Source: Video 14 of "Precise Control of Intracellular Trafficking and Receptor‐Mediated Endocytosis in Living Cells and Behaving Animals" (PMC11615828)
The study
The authors build a chemically or light-inducible dimerization tool that links chosen vesicles to cytoskeletal tracks in living cells, and test what this does to vesicle traffic. One partner (FKBP) is fused to a vesicle marker, the other (FRB) to a cytoskeleton-binding protein; rapamycin makes FKBP and FRB bind each other.

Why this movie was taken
Most tests used COS7 cells; this one tries the tool in another cell type, MDCK kidney cells, treated with 100 nM rapamycin. EMTB-CFP-FRB (blue/cyan) labels microtubules; mNeon-FKBP-Rab11a (green) labels recycling endosomes. Four panels: EMTB-CFP-FRB top left, Rab11a top right, merge bottom left, computed vesicle tracks ("Trajectory") bottom right. The track colours probably encode speed, but no key is given. The printed clock runs from 0 to 600 s over 121 frames, about 5 s apart. When rapamycin was added is not stated in the available text. Scale bar length is not stated for this movie.

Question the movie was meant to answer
In MDCK cells treated with rapamycin, does the movement of Rab11a-labelled vesicles change or stay the same over time, and if it changes, when and how?

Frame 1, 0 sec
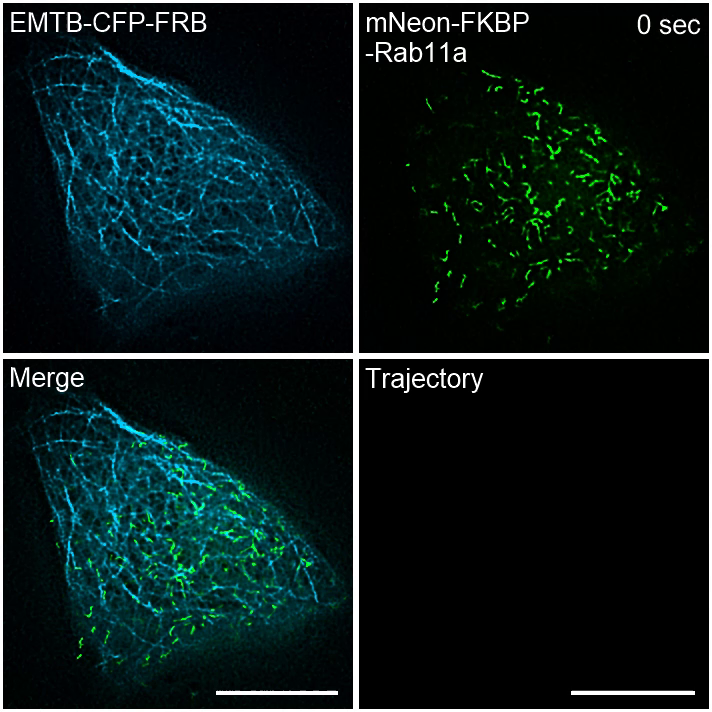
This MDCK kidney cell sorts internalised membrane through recycling endosomes, which carry Rab11a and return cargo to the surface. In other work, kinesin and dynein haul these carriers along microtubules in runs broken by pauses, and myosin Vb probably tethers those that reach the periphery to cortical actin [PMC4071412]. The experiment adds a switchable bond to that system: EMTB, a microtubule-binding domain with no motor activity, carries FRB, while Rab11a carries FKBP, so rapamycin should fasten the endosome surface to the microtubule lattice. If enough bonds form to resist the motors, the vesicles should slow or stall while the tracks stay intact.

At the start, EMTB decorates a dense microtubule meshwork, with thicker bundles along the cell edges, so the tracks and their FRB anchors are in place. Rab11a marks many separate puncta and short, often curved tubules spread through much of the cell but sparse in one microtubule-containing corner. This dispersed, tubular form is typical of recycling endosomes, although movement during exposure could lengthen some profiles. About a third of the Rab11a signal lies over the brighter EMTB lattice, only slightly more than the quarter expected by chance in so dense a mesh, so the endosomes are not yet laid out along the microtubules. No tracks have been drawn yet, so motility is unknown, and the frame cannot show whether rapamycin is already acting.

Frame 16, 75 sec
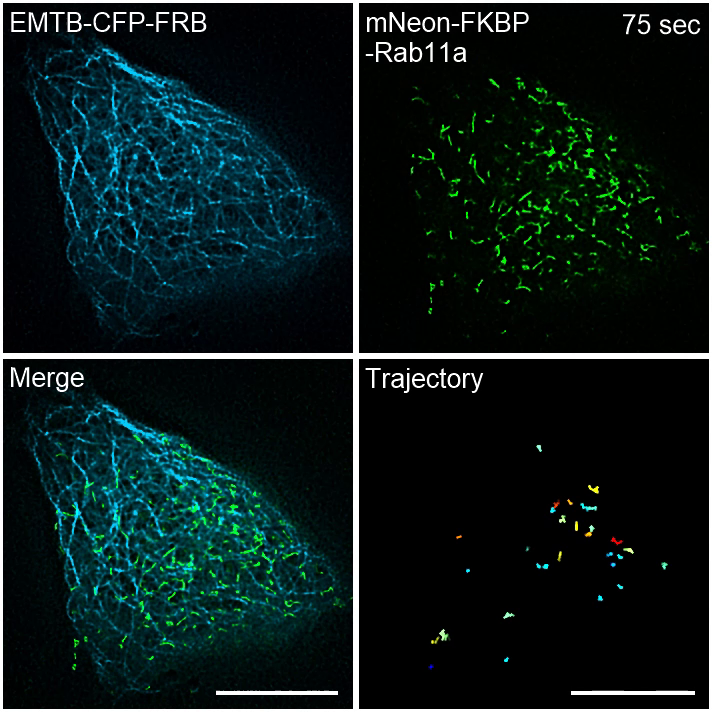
Most recycling endosomes are still mobile: the Rab11a pattern is largely redrawn every 10 to 15 s, so few puncta or tubules can be matched from one sampled moment to the next. Turnover this fast suggests motor-driven transport, although tubules moving in and out of focus would add to it. Rab11a tubules also become more numerous in the previously sparse, microtubule-containing corner, so carriers can still reach it.

A minority behave differently. A short row of puncta at the lower left edge holds nearly the same place from about 25 to 75 s, and the tracks, only about thirty, are mostly short and compact. EMTB is only slightly stronger at such stationary endosomes than beside them, so pausing, docking or confinement fits better than a bond to the lattice. The tracks probably favour slow vesicles, since fast ones are hard to link at 5 s spacing, so they do not show that the population has slowed.

The microtubule mesh stays dense as individual filaments shift, so tracks remain available. Widespread tethering is not evident: Rab11a still overlaps the lattice little more than chance would give.

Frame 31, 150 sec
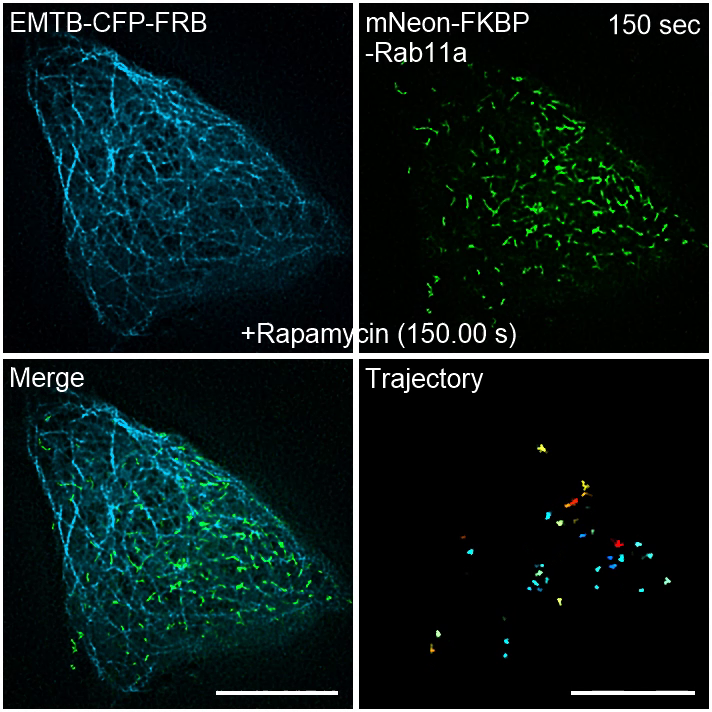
The recycling endosomes are still in their untreated state: the movie marks rapamycin addition at 150 s, so everything up to this moment is baseline. Rab11a carriers keep rearranging, with most puncta and tubules unmatched from one 10 to 15 s sample to the next, at a rate that has stayed level since the start. Longer bent or forked tubules appear near the left side, at about 90 and 140 s for example, and are soon replaced. This fits motors pulling and remodelling tubular membrane along microtubules, though focus changes may contribute.

The lower-left row of endosomes persists, with small changes in shape and spacing, so a few carriers are paused, docked or confined by some rapamycin-independent means. Similarly, about thirty compact tracks already exist without the drug, so short tracks alone cannot demonstrate tethering. The microtubule mesh remains dense while filaments shift, and Rab11a lies over it barely more often than chance predicts. A drug effect would have to appear after this point, as longer-lasting positions across most of the population and as closer alignment of Rab11a with the microtubules.

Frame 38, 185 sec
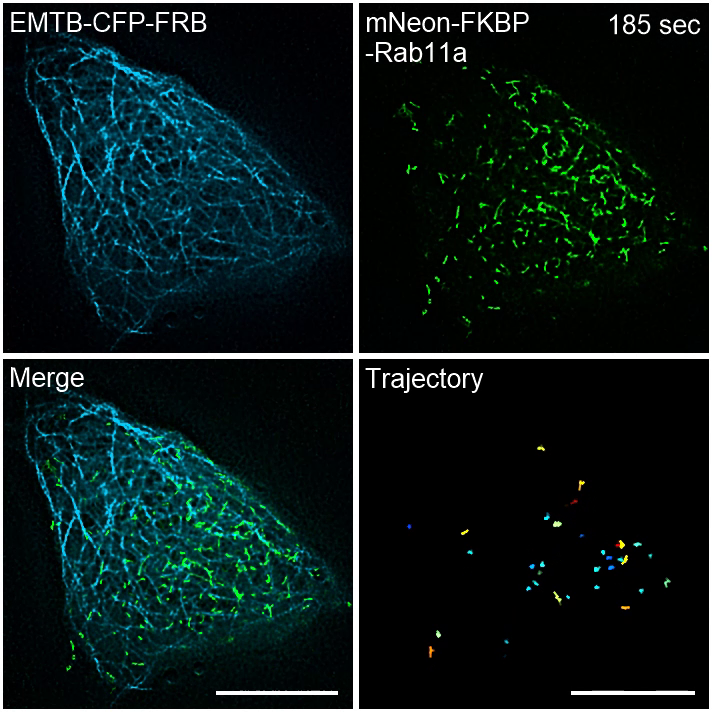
Recycling endosomes are still moving 35 s after rapamycin, so any tethering has not yet arrested most of them. The Rab11a pattern turns over as fast as it did before the drug, and it overlaps the EMTB lattice hardly more than before. The roughly thirty tracks now include several slightly longer, straighter ones. One punctum near the left edge holds its place from about 170 s and gains its own compact track, but similar stationary endosomes existed before the drug.

At 180 s Rab11a tubules briefly look longer and more continuous in the central and upper cell, some bending into arcs or rings. The EMTB mesh becomes crisper and more looped at the same moment and both are already easing by 185 s, so a small focus shift is the likelier cause; these arcs are not evidence of tethering.

A delay is plausible. In the study's COS7 cells, soluble FKBP lined EMTB-coated microtubules within about 20 s of rapamycin, so drug entry need not be slow. Here the slow step is probably gathering enough bonds on each endosome, beside a microtubule, to resist its motors.

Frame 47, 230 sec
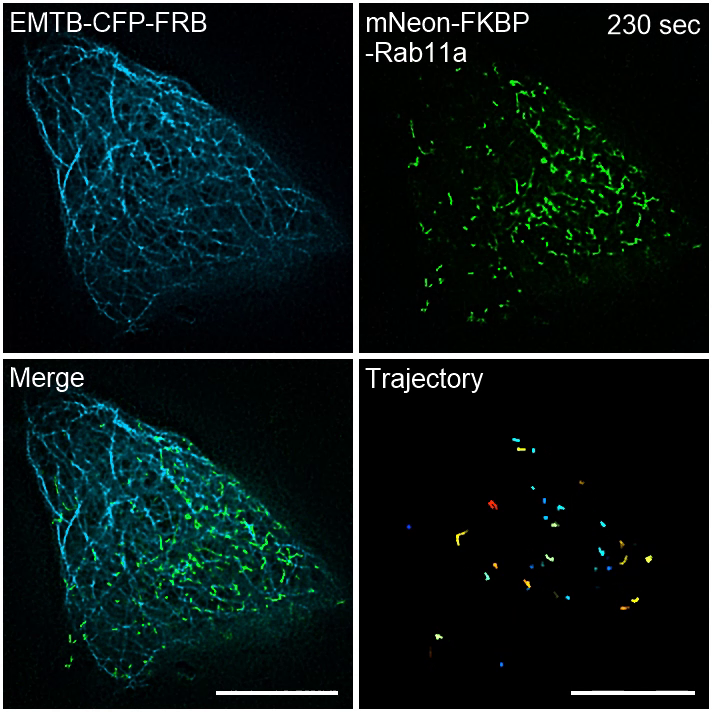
Most recycling endosomes are still moving 80 s after rapamycin, but the population has begun to hold its places longer. Rab11a tubules rearrange within 5 to 15 s in much of the cell, and by 210 s shorter, scattered pieces predominate, so motors, or shifts in focus, are still remodelling these membranes faster than most bonds can hold them. Even so, from about 205 s, 55 s after the drug, the pattern stays more alike over 10 s than it did at any sustained stretch of baseline, and the similarity keeps climbing. Rab11a overlap with the EMTB lattice also begins to rise, to about 38%, with about 27% expected by chance.

From about 210 s, the Rab11a tubules at the left edge keep similar positions through 230 s, and from 215 s so does a diagonal string in the upper cell. That is what growing FKBP–FRB bonding would produce where EMTB-coated microtubules are close by. Elsewhere, tubules still change shape and place, and a few tracks lengthen, including a hooked one left of centre, so any arrest is partial. The microtubule mesh remains intact, so loss of tracks would not explain such holding.

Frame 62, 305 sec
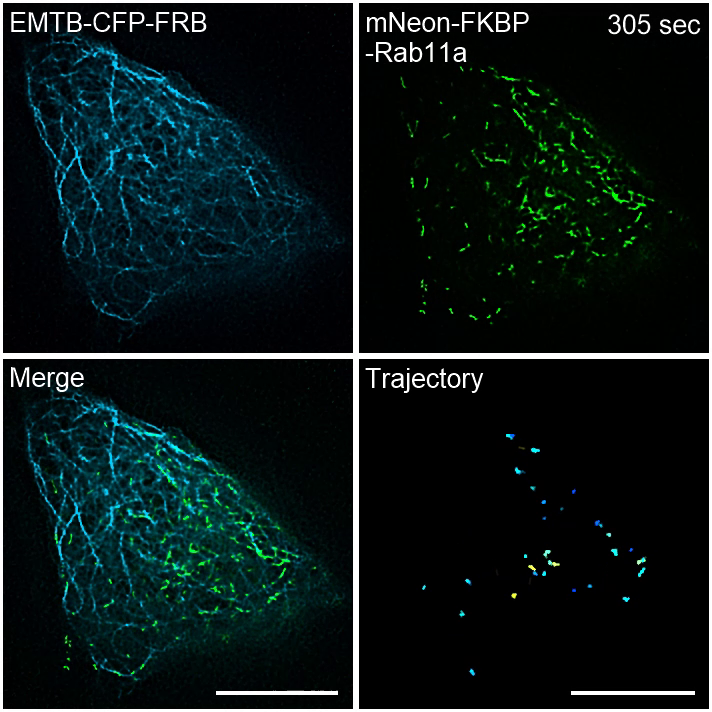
Rab11a endosomes are now clearly slowing and settling onto microtubules, 155 s after rapamycin. Resemblance of the Rab11a pattern over 10 s has risen about halfway from its baseline level toward complete stillness. The longer tracks present at 230 s, including the hooked one, drop out by about 290 s without similar replacements. By 305 s nearly all of the roughly thirty tracks are compact and the colour mix has narrowed, consistent with lower speeds if colour encodes speed. Compact tracks existed before the drug, so the loss of longer excursions is the more telling change.

Position supports this strongly. About half of the Rab11a signal now lies over the EMTB lattice, when chance would give about a quarter, and at baseline it exceeded chance only slightly. A group of Rab11a tubules near the right corner stays on or beside microtubules from about 255 to 305 s, though its branches change shape. By 305 s, endosomes also line the left-edge bundles and the curved microtubules at the lower edge. Accumulating FKBP–FRB bonds probably now resist the motors. Arrest is incomplete, because many central tubules still change shape and place, and bound endosomes could move as their microtubules shift.

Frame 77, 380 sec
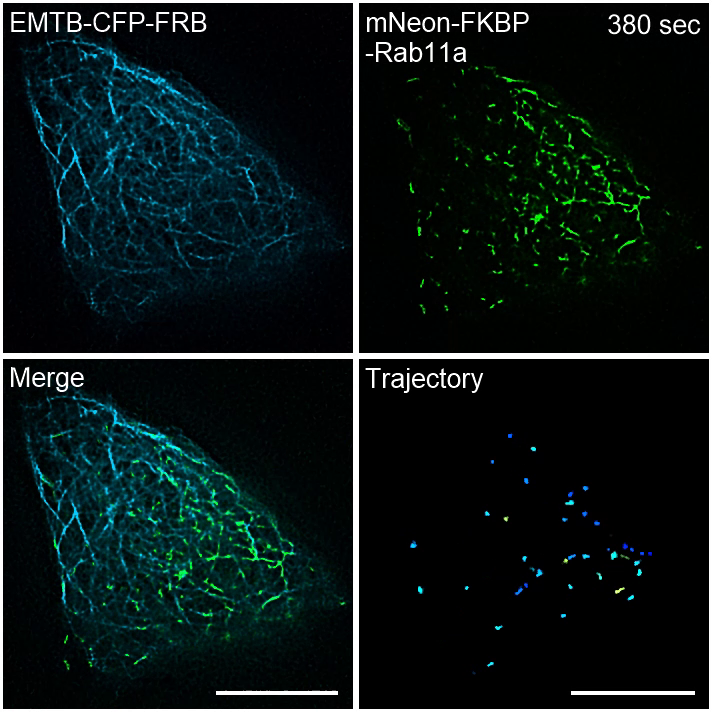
Rab11a endosomes are now more firmly held, about 230 s after rapamycin, though still not all of them, and they are spreading out along the microtubules. Some 60% of Rab11a signal lies over the EMTB lattice, more than twice the chance level. The group near the right corner has persisted since about 255 s. From about 340 s its tubules form a more continuous network whose main branches can be followed through 380 s, well beyond the 10 to 15 s turnover at baseline. One branch runs along a bright microtubule segment. By about 375 s another reaches toward separate Rab11a pieces that already lay on the same line near the cell centre, so the two nearly join. Bonds forming along the membrane probably spread tubules over the lattice, although fusion of tubules could also make them join.

Tracks rise to about forty, nearly all compact, with more at the presumed slow end of the colour scale. A short curved central run seen around 320 to 340 s is gone by 380 s. Slower endosomes are easier to link, so both changes fit arrest.

The lower-edge endosomes thin out and rearrange as the curved microtubules there break up and weaken, more than the general dimming of EMTB explains, so held endosomes can still shift with their tracks. Many central tubules still reshape.

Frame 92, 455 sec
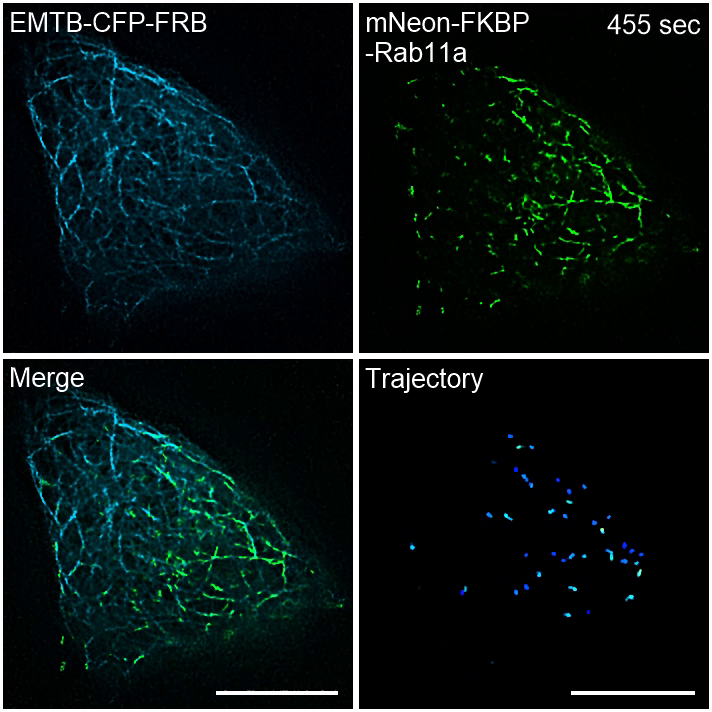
Rapamycin's hold on the recycling endosomes has deepened, 305 s after addition. About 70% of Rab11a signal now lies over the EMTB lattice, nearly three times the chance level. The branched Rab11a network near the right corner keeps its main limbs throughout, so parts of it have lasted about 200 s. The limb that points to the cell centre fills in, and by about 435 s Rab11a covers most of a nearly straight line, with small gaps left. It grew from separate pieces already on that line, so alignment or end-to-end joining on one microtubule fits better than one tubule stretching inward.

EMTB along this line also strengthens, although EMTB dims in the cell as a whole. The capture may therefore be mutual: a microtubule may be drawn to the membrane, or EMTB-FRB recruited to FKBP-Rab11a, as endosomes bind the lattice.

Tracks stay near forty, but those at the presumed faster end of the scale are almost gone after about 420 s, leaving compact, slower ones. Tracks thin out near the lower left although Rab11a endosomes remain there, so that loss does not measure motility.

Central tubules still reshape, including a cluster that is broken up by 455 s. Left-edge microtubules also bend and rearrange, so a tethered endosome need not be motionless.

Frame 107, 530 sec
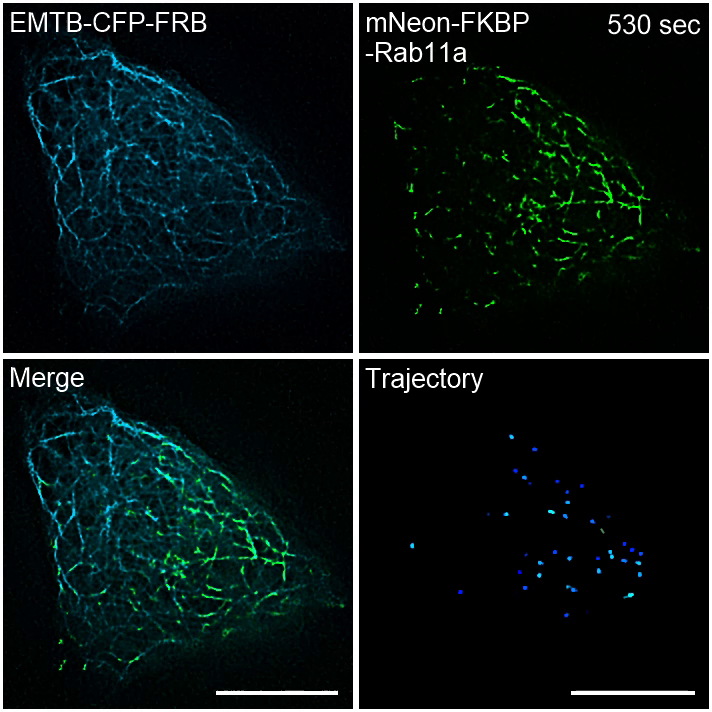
Most recycling endosomes that can be followed are now nearly stationary, 380 s after rapamycin, and arrest looks close to a plateau. Many tracks at 530 s mark almost the same places as at 455 s, especially around the right corner, and most have shrunk to dots at the presumed slow end of the scale. With roughly as many endosomes tracked as before, this shrinkage points to smaller displacements rather than lost links. FKBP–FRB bonds probably now outnumber the motors that could pull each carrier free, leaving mainly local jitter.

Rab11a overlap with the EMTB lattice creeps up further, to about 77%, so membrane and microtubule go on aligning after long-range movement has stopped. The branched Rab11a network keeps its main limbs, and the straight limb stays as fully covered as at 455 s, with small gaps that come and go. At its inner end, a Rab11a cluster still changes shape.

The microtubules are quieter too: the EMTB pattern changes less from moment to moment than before the drug. Tethered membrane might cross-link and steady them, but a general loss of cell motility could also contribute. Near the left edge, microtubules nevertheless bow into a rounder loop, with endosomes along it. Tethered membrane could ride such bending, so residual motion need not be motor transport.

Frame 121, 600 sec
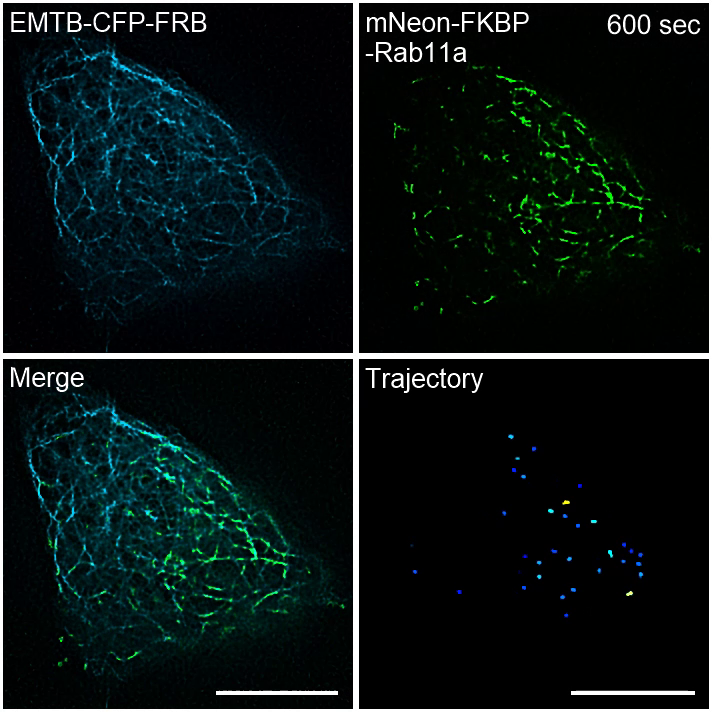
The recycling endosomes stay arrested to the end, 450 s after rapamycin, so the plateau holds. Most tracks remain dots in the same places as at 530 s, and the branched Rab11a network near the right corner keeps its main limbs. Almost 80% of Rab11a signal lies over the EMTB lattice, scarcely more than at 530 s, so alignment with the microtubules is also levelling off.

Two tracks take on colours nearer the presumed fast end of the scale, from about 560 and 575 s, yet neither endosome travels far. Local jitter, or a tubule changing shape while anchored, would explain this. The central cluster still reshapes, and lower-edge microtubules remain faint while some Rab11a tubules stay nearby.

In this MDCK cell, then, Rab11a movement goes from rapid turnover to detectable slowing from about 55 s after rapamycin, roughly half-way arrest by about 155 s, and near-arrest by about 380 s, while the endosomes come to lie along microtubules. FKBP–FRB tethering is the likeliest cause. In the study's COS7 cells, vesicles given vehicle, or lacking FKBP and given rapamycin, kept moving, which argues against light or rapamycin alone, but this movie has no untreated MDCK cell.

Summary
Recycling endosomes carry Rab11a and normally travel on motors. Here EMTB-FRB coats the microtubules, and rapamycin should bond it to FKBP-Rab11a, so that the tracks become anchors. From 0 to 150 s, before the drug, most Rab11a puncta and tubules could not be matched after 10 to 15 s, although a few at the lower left already stayed put, and Rab11a lay over the EMTB lattice barely more than chance predicts (about 32% against 26%). After rapamycin at 150 s, turnover was unchanged until about 200 s, then positions began to last longer. Between about 230 and 305 s longer excursions disappeared, about half of the Rab11a signal came to lie over the lattice, and a group near the right corner began to persist. By 380 to 455 s this group had become a network, with one limb built from separate pieces along an EMTB-labelled line. By 530 s most trackable endosomes were nearly stationary with about 77% of Rab11a over the lattice, and they remained so at 600 s, while a central cluster still reshaped. Bonds accumulating until they resist the motors would explain the delay and the gradual arrest.

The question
Rab11a movement changes: it slows from about 205 s (55 s after rapamycin), is about half-way to arrest by 305 s, and reaches near-arrest by about 530 s without visible recovery. The movie answers when and how clearly for this one cell. Two signs independent of tracking, which favours slow endosomes, agree: the Rab11a pattern persists ever longer, and it moves from near-chance overlap with microtubules to lying along them. This alignment makes tethering to the lattice a better explanation than a simple stop, and microtubules remain, so wholesale track loss is not the cause. In the study's COS7 movies, vesicles given vehicle, or lacking FKBP and given rapamycin, kept moving, so light damage or rapamycin alone is unlikely, but no such MDCK control is shown. FKBP-Rab11a endosomes in a COS7 cell stopped within about 40 s of rapamycin, so this MDCK cell responded more slowly; one cell cannot say whether that reflects cell type, expression level or drug delivery.

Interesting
First, Rab11a pieces assemble into a branched network on a subset of microtubules, and EMTB along the straight limb strengthens as Rab11a covers it, although EMTB dims in the cell as a whole. Capture may be mutual: membrane zips along the lattice while microtubules, or EMTB-FRB itself, are drawn to the membrane. I am fairly sure of the alignment, but unsure of the mechanism. Photobleaching one limb would test whether its membrane is continuous, and an independent tubulin label whether microtubules move to it.

Second, the EMTB pattern itself becomes steadier after about 200 s. Endosomes bound at several points may cross-link microtubules, or the whole cell may be quietening, which would also slow endosomes. My confidence in the cause is low; tubulin imaging in MDCK cells with vehicle, or with Rab11a lacking FKBP, would separate these.

Third, lower-edge microtubules spread into curved arcs over the first 150 s, are still distinct at 305 s, and then break up and weaken by 380 to 600 s, more than the general dimming of EMTB explains. The edge may be retracting, the microtubules depolymerising, or that part leaving focus. Imaging tubulin and a membrane marker in volume, with and without rapamycin, would separate these.

